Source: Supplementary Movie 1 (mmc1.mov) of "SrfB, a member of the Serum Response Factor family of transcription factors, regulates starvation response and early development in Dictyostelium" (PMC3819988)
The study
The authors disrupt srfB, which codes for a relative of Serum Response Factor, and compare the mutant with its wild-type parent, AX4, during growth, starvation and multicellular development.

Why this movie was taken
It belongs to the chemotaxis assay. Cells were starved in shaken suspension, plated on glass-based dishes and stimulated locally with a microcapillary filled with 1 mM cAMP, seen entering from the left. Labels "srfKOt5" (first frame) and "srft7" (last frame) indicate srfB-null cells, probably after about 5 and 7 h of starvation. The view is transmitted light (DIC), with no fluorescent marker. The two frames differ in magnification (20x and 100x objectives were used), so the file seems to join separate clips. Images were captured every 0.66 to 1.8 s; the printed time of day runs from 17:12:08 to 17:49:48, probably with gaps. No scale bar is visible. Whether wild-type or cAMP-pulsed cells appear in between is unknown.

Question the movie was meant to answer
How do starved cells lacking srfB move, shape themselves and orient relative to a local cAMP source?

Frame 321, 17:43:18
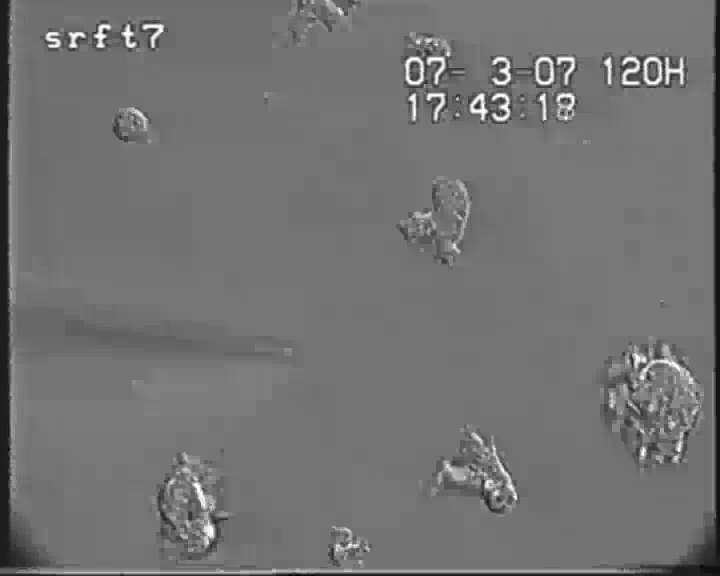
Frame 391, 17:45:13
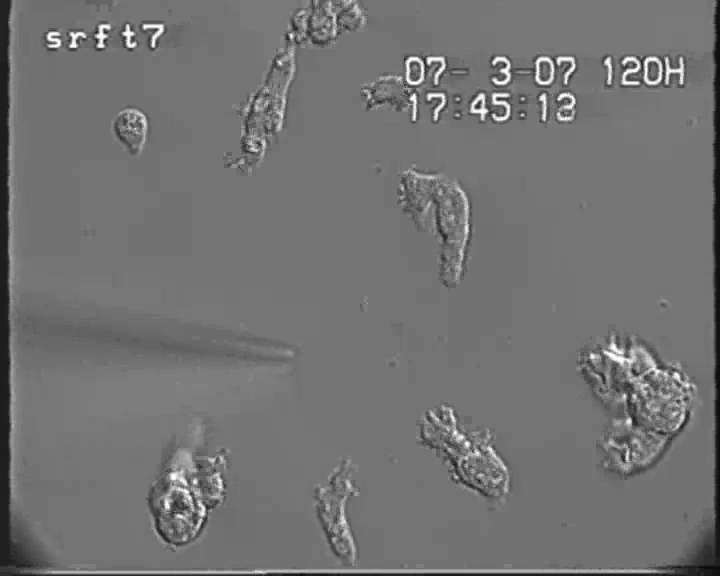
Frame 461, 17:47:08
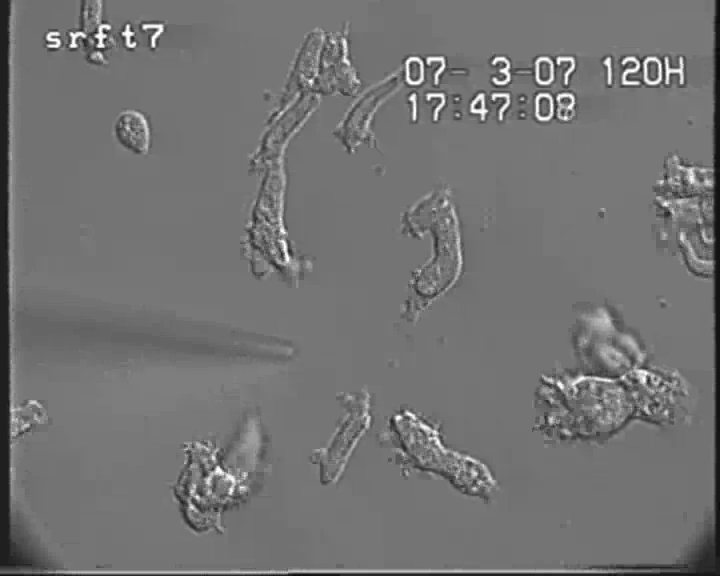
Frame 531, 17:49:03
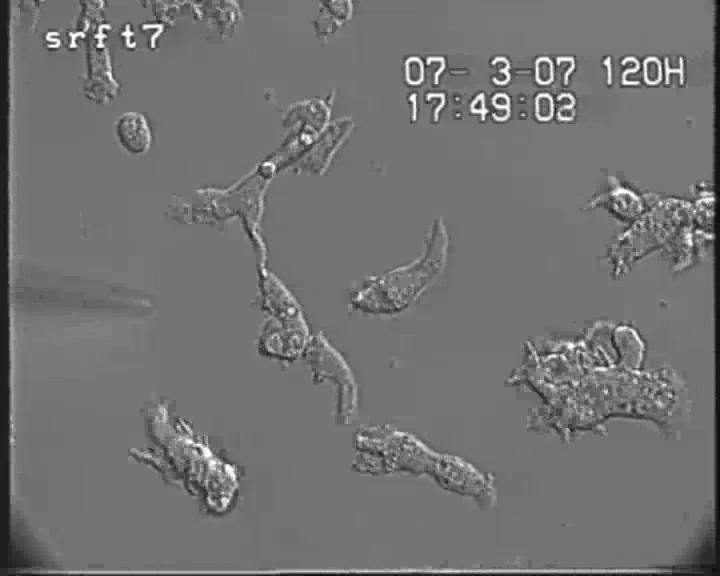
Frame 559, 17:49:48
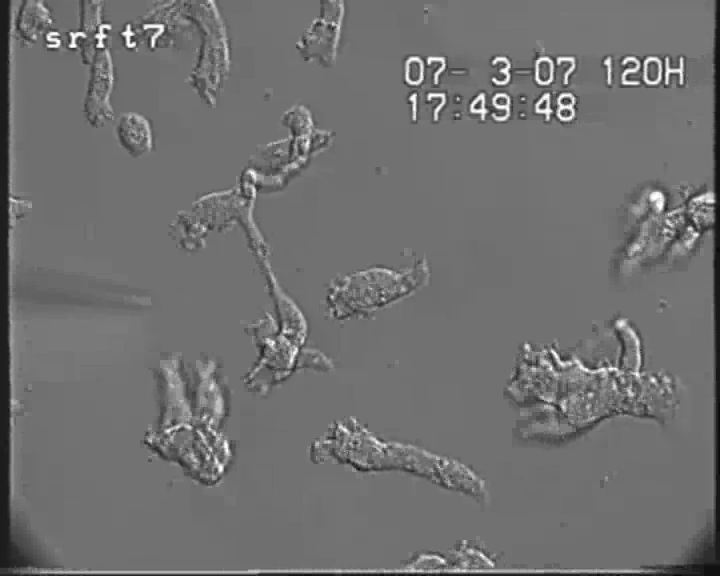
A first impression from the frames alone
A nearly stationary group collapses its raised arm, then builds new arms aimed at the moved source. Seen: the arm leans toward the old tip position in frames 415-479 and is lost by 495-511, as the group becomes compact. New arms rise toward the withdrawn tip in 527-559, first one and then two. The group travels little, so the arm direction reads out sensing separately from crawling. The collapse begins before the withdrawal near 17:48:22, so it is not simply a reaction to it. Inference: front extension may run in cycles, with each new cycle taking the current gradient direction. This is probably the cleanest re-aiming in the movie.

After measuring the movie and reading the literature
One anchored mutant clump re-points its arms
One clump of slime-mould cells lacking srfB folded its raised arm before the cAMP needle was pulled back and then grew three arms roughly toward the needle's new position, but with one needle move, and another clump that mostly missed the needle, it is not shown that the move caused the new aim.

What could not be tested comes first. The claim needs several needle moves, a buffer-filled needle and blinded scoring; the files hold one move and none of these. The substitute, whether other groups in the view aim raised arms at the source, came out mostly against it.

What the clump does. In the 7 h clip one clump of srfB-null cells below the needle holds a raised arm leaning toward the needle tip. The arm splits at frames 481-489 and is almost gone by 503; the needle is pulled back only at 506-509. The collapse is therefore not a response to the move. New fronts appear at 513-517, an up-left arm stands at 521-537, and a second joins by 541. There is no splice or repeated frame here. The same clump had already raised and lost an arm at 375-401 with the needle still, so arm loss does not need a needle move.

Does it re-aim? Mean arm direction is 55 deg before (source 61) and 107 deg after (source 105); later arms miss the old tip by 70 deg. But this is 3 arms against 3. Counting arms, not frames, the shift has p = 0.05, or 0.10 without an early low protrusion that was 64 deg off source.

Evidence against. The large clump at right missed the source in 4 of 4 arm episodes, by 33-85 deg, mostly raising arms near image-up. Pooled over both clumps, image-up predicts the 9 raised arms better than the source does (23 against 34 deg), though arm and source angles do correlate (r = 0.70). After the move the focal clump's source also lay near image-up, so this case separates the two poorly. A third clump has blurred processes pointing down, which argues against a purely optical bias. Three neighbouring single cells give no clean response. The clump also shifts by about its own width, so it is not a pure read-out of sensing.

Judgement. The sequence is real. Arm cycling independent of the move is seen; aiming by the new gradient is plausible, about even odds, and its cause is untested.

Relation to print. The source paper already describes these cells as rear-anchored, moving round their axis, with too many pseudopods and reduced though clear orientation. Self-cycling pseudopods biased by attractant, and a new front toward a new gradient, are published for single cells. What remains is one example in a raised multicellular arm.

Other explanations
1) Shared upward tendency of raised arms (flow, another attractant, tilted optics). For: the right group (4 of 4 episodes nearer to up than to the source on three, and off source on all) and the pooled comparison (23 v 34 deg). Against: the focal arms leaned right of up before the move; and a third, top-right group has blurred processes pointing down or down-left at 479-503 and 551-559, so a fixed optical displacement of all raised objects is unlikely. About 25%.

2) Spontaneous wandering of direction. For: only 3 v 3 arms, p = 0.05-0.10, and one early front 64 deg off. About 20%.

3) Old arm collapses because of the withdrawal. Excluded by order of events.

4) Gradient disturbed by the chain head lying at the tip about 495-505. May have hastened the end of the collapse, which began at 481-489.

5) Attraction to neighbouring cells. Unlikely, about 5%: the chain is to the upper right while the first new arm points upper left.

6) Splice or repeated frames. Excluded for 321-559.

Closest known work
Nearest: PMC2729408 (opened, passages). Single cells moving in other directions extend a de novo pseudopod in the direction of the new gradient (micropipette data cited as unpublished); the gradient hardly changes pseudopod frequency. Same principle; single cells, not a raised clump.

PMC3096608 (opened, passages): self-generated pseudopod cycle biased by attractant, and in steep gradients new pseudopods directly toward the source. This is the reader's inference, already in print.

PMC13012077 (opened): the gradient biases where the next pseudopod starts, not its later growth.

PMC3819988 (opened, source): rear-anchored srfB-null cells that orient without migrating.

PMC7465517, PMC7725310 (not opened, listings only): pseudopod timing and memory.

Left as new: one example in a multicellular, raised, srfB-null arm, with cause untested.

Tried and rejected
Automatic arm detection found too few blurred arms; angles were digitised by hand, with the same sense of change (18-58 deg in 425-473, 109-133 deg in 521-557, where detected). Blur area is unusable at about 501-505 and after the move, when the arms lie nearer focus.
Withdrawn from my first draft: that two nearby single cells and the chain front support re-aiming. On enlargement, the upper cell was already swinging leftward between 463 and 505, before the move; the lower large cell hardly changes axis; the small cell bends as it meets the chain. By eye, 0 of 3 is a clean response.
Withdrawn: fixed optical tilt as a full account of upward arms, because of the top-right group. Wild type cannot test re-aiming, since its needle stays put.

